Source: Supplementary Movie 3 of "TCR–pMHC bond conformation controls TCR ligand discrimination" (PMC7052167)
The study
The authors use FRET in live primary CD4+ T cells from 5C.C7 TCR transgenic mice to measure distances between the TCR and its ligand, a peptide-MHC complex (pMHC), and between the TCR and its signalling chain CD3ζ. Cells are placed on a glass-supported lipid bilayer or a coated glass surface carrying pMHC plus the accessory proteins ICAM-1 and B7-1.

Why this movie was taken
It is cited among the checks of these pMHC-bearing surfaces and concerns the immunological synapse, the contact between a T cell and the ligand surface. Left panel: green fluorescence over a grey transmitted-light-type image; right panel: green alone. The available text does not say what green labels (Cy3-pMHC and CD3ζ-GFP are both used in the study), which peptide was used, or whether this is bilayer or glass. The printed clock runs from 0 to 161 s over 162 frames, about 1 s apart. Scale bar 2 µm.

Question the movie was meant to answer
How, if at all, do the amount and distribution of the green signal and the appearance of the cell change over time?

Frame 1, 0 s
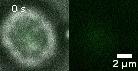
A single 5C.C7 CD4+ T cell sits over a surface that imitates an antigen-presenting cell. The surface offers pMHC for the TCR, ICAM-1 for the integrin LFA-1, and B7-1 for CD28. The TCR binds ligand but signals through its associated CD3 chains, including CD3ζ. In other work on T cells meeting agonist pMHC, adhesion flattens the cell within a minute or so. Engaged TCRs then gather into microclusters, and actin flow followed by dynein carries these to the centre of the synapse over minutes. If the pMHC is mobile in a bilayer, it is dragged along with them. The movie asks whether molecules accumulate and rearrange in this way here. A rise in signal would mean ligand captured beneath the cell if the label is on pMHC, or receptor complex brought to the contact if it is CD3ζ-GFP.

At the start, the cell is compact and nearly round, about 7 µm across with a smooth edge and no obvious lamellipodium, so it has probably just landed and has barely spread. The labelled molecule gives only a weak, diffuse signal under the cell's middle, with no distinct clusters. This fits a contact that is just beginning, although out-of-focus fluorescence from the cell body could also contribute.

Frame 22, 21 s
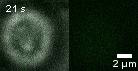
The T cell has not begun to build a visible synapse. It stays round and compact, about 6–7 µm across, with no spreading skirt of actin-driven membrane, and it rocks back and forth by a fraction of a micrometre, as a loosely held cell might. Firm LFA-1 adhesion and TCR-triggered spreading are therefore not evident yet.

The labelled molecule does not accumulate. Its faint central haze fades to near background by about 10 s and is lowest from then until about 18 s, without microclusters; at 20–21 s a barely detectable, broad haze returns. This weakens my earlier suggestion of a contact just beginning, since capture of pMHC or recruitment of CD3ζ should raise the signal. The fall could be photobleaching or a focus shift, as the cell outline also softens, and the hint of return favours focus; real loss of bound molecules is possible but cannot be separated from these. The bright patch inside the cell has no matching fluorescence, so it is probably light refracted by the cell body or an organelle, not a receptor cluster.

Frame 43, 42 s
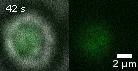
The T cell's labelled molecule now comes into view slowly rather than in a burst. After the minimum at about 10–18 s the summed signal climbs almost continuously: a haze about 5 µm wide by 26–33 s, clearly visible by 35 s, then about 60% stronger by 42 s. As it brightens, the patch narrows to just under 4 µm, under the middle of a cell whose outline stays 6–7 µm across. No separate microclusters or inward transport can be seen.

A diffuse patch that narrows while it brightens looks much like a concentrated object, or the cell's underside, approaching the imaged plane. That would happen if the cell settles toward the surface, with or without true receptor recruitment, or if focus drifts. If the label is pMHC, TCRs trapping ligand could also raise it. The dark surroundings slightly favour CD3ζ-GFP, although sparse pMHC would look similar.

Refractile bodies, probably unattached cells or fragments, pass across the T cell at 31–32 s, so the medium is moving and may jostle it. The recovery makes photobleaching an unlikely main cause of the earlier fade; a focus change or loose, intermittent contact fits better.

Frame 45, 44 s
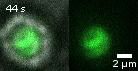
The T cell's contact region brightens abruptly, in two different steps. Between 42 and 43 s the summed signal of the labelled molecule jumps about 2.5-fold without the patch narrowing. Between 43 and 44 s the sum barely changes, but the brightest part gains about half again as the patch sharpens, from roughly 4 by 3.2 to 3.2 by 2.6 µm at half height. At 43 s it is stronger in two broad zones; by 44 s these form an oblique band. The patch stays well inside the cell outline, which becomes more angular but does not spread.

The first step is too fast for receptor transport and does not look like simple refocusing. The cell's underside may have pressed onto the surface, but the dark background also drops in the same second, so a change of exposure or display cannot be excluded. The second step, sharper at constant total, is what focus alone would give.

The band may mark where the membrane sits closest or where receptor complexes are denser. Rapid TCR trapping of mobile pMHC could contribute, but no distinct microclusters are resolved, and the label remains undetermined.

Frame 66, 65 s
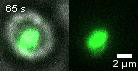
The T cell's labelled molecule now appears as one compact cluster, but most of this change could be focus rather than gathering. The signal is still switching second by second: an oblique, notched band at 47 s, a broad faint disc at 48 s, the band again by 50–52 s, broad and faint at 53 s. Between 53 and 55 s it becomes a dense, nearly round body just under 3 µm across, and by 62–65 s an oblique oval about 3.2 by 2.4 µm, with one brief softening at 64 s. The cell stays round, about 6 µm across, without spreading, and the oval lies off-centre beneath it.

Through all this the summed signal stays within about 10% of its mean, although saturation after 55 s makes that a minimum. So no clear addition of molecules accompanies the condensation, and widening and narrowing within a second or two cannot be receptor transport. An already concentrated structure moving in and out of the imaged plane explains this best. Some inward gathering of TCR complexes by actin flow, which averages about 0.09 µm/s in Jurkat cells [PMC2912367], may be hidden within it, but no microclusters can be followed.

The band's return in the same orientation suggests a real, stable structure that becomes the oval.

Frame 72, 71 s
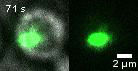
The T cell's body now moves relative to its cluster, which stays almost fixed over the surface. After rocking through 66–68 s, the cell body shifts by about 1 µm from 69 s and keeps that offset, while the cluster's centre hardly moves. The distance between their centres grows from about 0.7 µm at 65 s to 1.7 µm, so the cluster ends up against one flank of a cell still about 6 µm across and not spreading.

This suggests that the cluster lies at the contact and is held there, probably by many TCR–pMHC bonds, perhaps with LFA-1 adhesion nearby, while the rest of the cell pivots around it. That makes a simple optical slice through the cell body less likely, although tilting of the cell could mimic part of the shift. The cell's own cortex may drive the pivot, but other bodies drift past at 66 and 69 s, so moving medium or collisions could push it passively.

The cluster also changes from an oblique oval to a slightly flatter one, its long axis turning toward the direction of cell movement. Cortical pulling or a change of tilt could do this. Its size stays near 3 by 2 µm, and saturation hides whether molecules are still being added.

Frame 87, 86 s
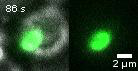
The T cell keeps its TCR-associated cluster and stays tethered by it while the body swings about. The cluster's centre drifts only about 0.3 µm over the surface and its size stays near 3 by 2 µm. No separate peripheral microclusters appear, although saturation would hide molecules added within it.

The cluster turns: it lies flat with a briefly tapered end at 74 s, tilts from about 78 s, and is clearly oblique by 81 s, an orientation it then keeps. At 83 and 85 s its middle dims for single seconds, leaving a brighter rim, and recovers at once. The summed signal hardly changes, so the cluster has probably left the imaged plane briefly, without losing molecules. The cell lengthens to roughly 7 µm at 78 s, and between 84 and 86 s its body lurches by roughly half a micrometre or more. The cluster now sits at, or slightly beyond, the trailing flank.

Cortical pulling against an adhesive patch could explain both the turning and the offset, but tilting of the cell, or a push from moving medium and passing cells, could too. The cluster is compact but off-centre, and the cell has built no broad, symmetric synapse.

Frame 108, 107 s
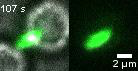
The T cell's body moves away from its anchored TCR-associated cluster, which ends as a spindle between the anchored site and the cell. The centres of cell and cluster separate from about 2.1 µm at 86 s to 3.1 µm at 107 s, while the cluster itself shifts by no more than about 0.4 µm. From 94–96 s one end tapers out past the cell's visible edge, and by 107 s the spindle is just under 4 by 1.7 µm. Its projected area is similar or slightly smaller and its summed signal is nearly unchanged, so molecules are being rearranged or viewed at another angle, rather than added, though saturation limits this.

At 91–92, 94–95 and 97–98 s the cluster repeatedly dims into a broader patch with a darker middle, and is dense again at 93, 96 and from 99 s. Such second-by-second reversals, with the total falling by under 10%, show it bobbing in and out of the imaged plane rather than dispersing.

The cluster is therefore not rigidly flat on the surface. Cortical pulling against adhesive bonds could draw the membrane into a tail, perhaps uropod-like, but a patch tipping toward edge-on would also narrow it. A compact refractile spot over the cluster by 104–107 s fits thickened or folded membrane. A neighbouring cell has moved close to the outer tip, so attachment to that cell is possible, but contact is not resolved and nothing has detached.

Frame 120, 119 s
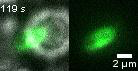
The T cell has not torn away from its anchored cluster. Its body swings back beside it, within about 2 s at first, so that the inner half of the cluster again overlaps the cell by 109 s. My picture of a body departing from the cluster was therefore too strong, and pivoting or tilting around a tether fits better. The neighbouring cell has moved off the outer tip by 109 s while the cluster stays put, so attachment to that cell is unlikely.

From about 113 s the cluster becomes a teardrop, broad toward the cell and tapered outside, and its centre creeps nearly half a micrometre cellward. Cortical pull may be drawing the tail in, but no detachment or shedding is visible.

The labelled molecule dims abruptly at 118 s, most at the outer tip, and is already brightening at 119 s; weaker one-second dips occur at 110 and 112 s. At 118 s the summed signal falls by only about 8% while the cluster blurs and widens, and the cell outline also softens. The cluster has therefore probably lifted or tilted out of focus briefly, as it did before, and little or no bound molecule needs to have been lost.

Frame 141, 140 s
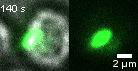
The T cell keeps its TCR-associated cluster and draws the tail back in, so that the cluster again lies along the cell's flank. At 122 s it is a sharp spindle nearly 4 µm long that still pokes past the cell edge. By 136–140 s it is a shorter, fuller oval about 3.3 µm long, with its outer tip about half a micrometre closer to the cell. Its centre barely moves, while the body rolls over it by 130–133 s and ends with a flattened flank there. Cortical tension probably rounds up the membrane as the body settles, though a change in tilt would look similar.

Brightness recovers by 122 s, dips at 123–124 s and again at 133 s, and returns each time, with the summed signal nearly constant. The 118–119 s dimming was therefore not lasting loss of molecules; the contact probably moves in and out of focus. A faint haze appears beside the cluster, inside the cell outline, from about 126–128 s and strengthens by 140 s. It may be receptor elsewhere on the cell, which would slightly favour CD3ζ-GFP, or out-of-focus light.

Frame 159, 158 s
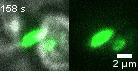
The T cell reveals a second, weaker TCR-associated patch while the first cluster stays anchored. The faint haze at 140 s resolves by 141–143 s into a separate patch inside the cell outline. It then alternates between two appearances: compact and bright at 147 s, when it peaks close to saturation, and again at 150, 153 and 158 s; broader, dimmer or ring-like at 151–152, 154–155 and 157 s. Changes this quick in both directions resemble the main cluster's earlier focus dips, so a small object moving through the imaged plane is the simplest explanation. Stepwise assembly of a contact is not shown.

The patch lies about 1.6 µm from the main cluster's centre at 146–150 s and about 2.5 µm away at 155–158 s. It follows the cell body only partly, so it is probably carried on or in the cell: receptor at another membrane contact, or an intracellular CD3ζ pool. This modestly favours CD3ζ-GFP, although mobile captured pMHC could also move this way.

Meanwhile the body moves off again, its centre going from about 2.4 µm to about 4 µm from the main cluster, which barely moves but narrows into a spindle projecting mostly outside the cell. The tail retraction I described at 140 s was therefore reversible, which fits continued pivoting around a tether.

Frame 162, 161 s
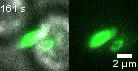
The T cell ends the movie still tethered by its main TCR-associated cluster, while the second, weaker patch remains unsettled. The patch is compact through 159 s, then dims in its middle and by 161 s is an open, oval ring about 1.5 µm across, the same kind of reversal it showed between 151 and 158 s. A compact object slipping out of focus explains this most simply. A contact whose centre lifts from the imaged plane could look like this, as could CD3ζ in the membrane of an internal compartment, so a new synaptic contact remains unproven.

The main cluster barely moves, but from 160 s a fainter tip extends at its cellward end, lengthening it to about 4 µm. The rocking body probably draws out or tilts the membrane there.

Over 161 s, signal went from faint to strongly concentrated. Most of the rise in amount came in a single second, at 43 s, and the compact form was reached by 55 s; afterwards the summed signal stayed nearly flat. The cell never visibly spread or formed a symmetric synapse; it pivoted about one dense, off-centre contact.

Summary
A T cell reads pMHC on a surface through TCRs that signal via CD3ζ. In other work, adhesion spreads the cell while actin flow and then dynein gather engaged receptors centrally [PMC4923147]. Here a round 5C.C7 T cell, 6–7 µm across, showed a faint haze at 0 s that faded by about 10 s and returned slowly from about 20 s, narrowing from 5 to 4 µm. At 43 s the summed signal jumped about 2.5-fold in one second, then stayed nearly flat to the end. The patch became a dense body about 3 µm across by 55 s, after switching between sharp and broad forms, so refocusing explains much of the condensation; some cortical gathering may be hidden in it. From 69 s the body rocked and pivoted while the cluster stayed nearly fixed, as if tethered, ending at the cell's flank. The cluster alternated between oval and spindle and repeatedly dimmed for a second or two (83–98, 118–119, 123–124, 133 s) without clear loss of total signal. A weaker second patch resolved by 141–143 s, was brightest at 147 s and alternated between compact and ring-like forms. The cell never visibly spread.

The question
The movie answers this partly. The labelled signal clearly rises, from near background (10–18 s) to strong (43–44 s), and takes the form of one compact cluster (55–65 s). That cluster persists off-centre (86 s), blurs transiently, and ends as a spindle with a separate weak ring (161 s). The cell stays unspread but shifts and tilts. What the rise means is not settled: it could be receptor recruitment, pMHC capture, membrane entering focus, or in part a change of exposure or display at 43 s, when the background also steps down. Saturation hides later changes in amount. Another recording from the same study, of CD3ζ-GFP microclusters on a bilayer, shows many separate microclusters over a wide contact merging into a central cluster within 2–3 min; no such stage is visible here. The label, peptide and surface are unstated, and one cell without a null-peptide control cannot show ligand dependence.

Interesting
First, the cell pivots about a nearly stationary cluster (69–161 s), their centres separating from 0.7 µm (65 s) to about 4 µm (158 s). TCR–pMHC bonds or LFA-1 may anchor it without spreading; the body may be moved by its own cortex or by medium and passing cells. I am moderately confident of the tether, but not of its molecules. Blocking LFA-1 or using null pMHC, with 3D imaging to exclude tilt, would test this.

Second, the cluster reversibly becomes a spindle projecting beyond the visible cell edge (107, 122 and 158–161 s). Cortical tension may draw out a membrane tail, perhaps uropod-like. Confidence is low to moderate, because tilt or offset between the two imaging channels could mimic it. A membrane dye, actin reporter and myosin inhibition would help.

Third, the second patch partly follows the body and flips between a bright spot and a ring within seconds (147–161 s). A small object crossing the focal plane is simplest; it could be another contact, or CD3ζ in an internal compartment. Confidence is low. Fast z-stacks would separate focus from structure, interference reflection would reveal contact, and endosome markers or surface-only TCR labelling would reveal an internal pool.

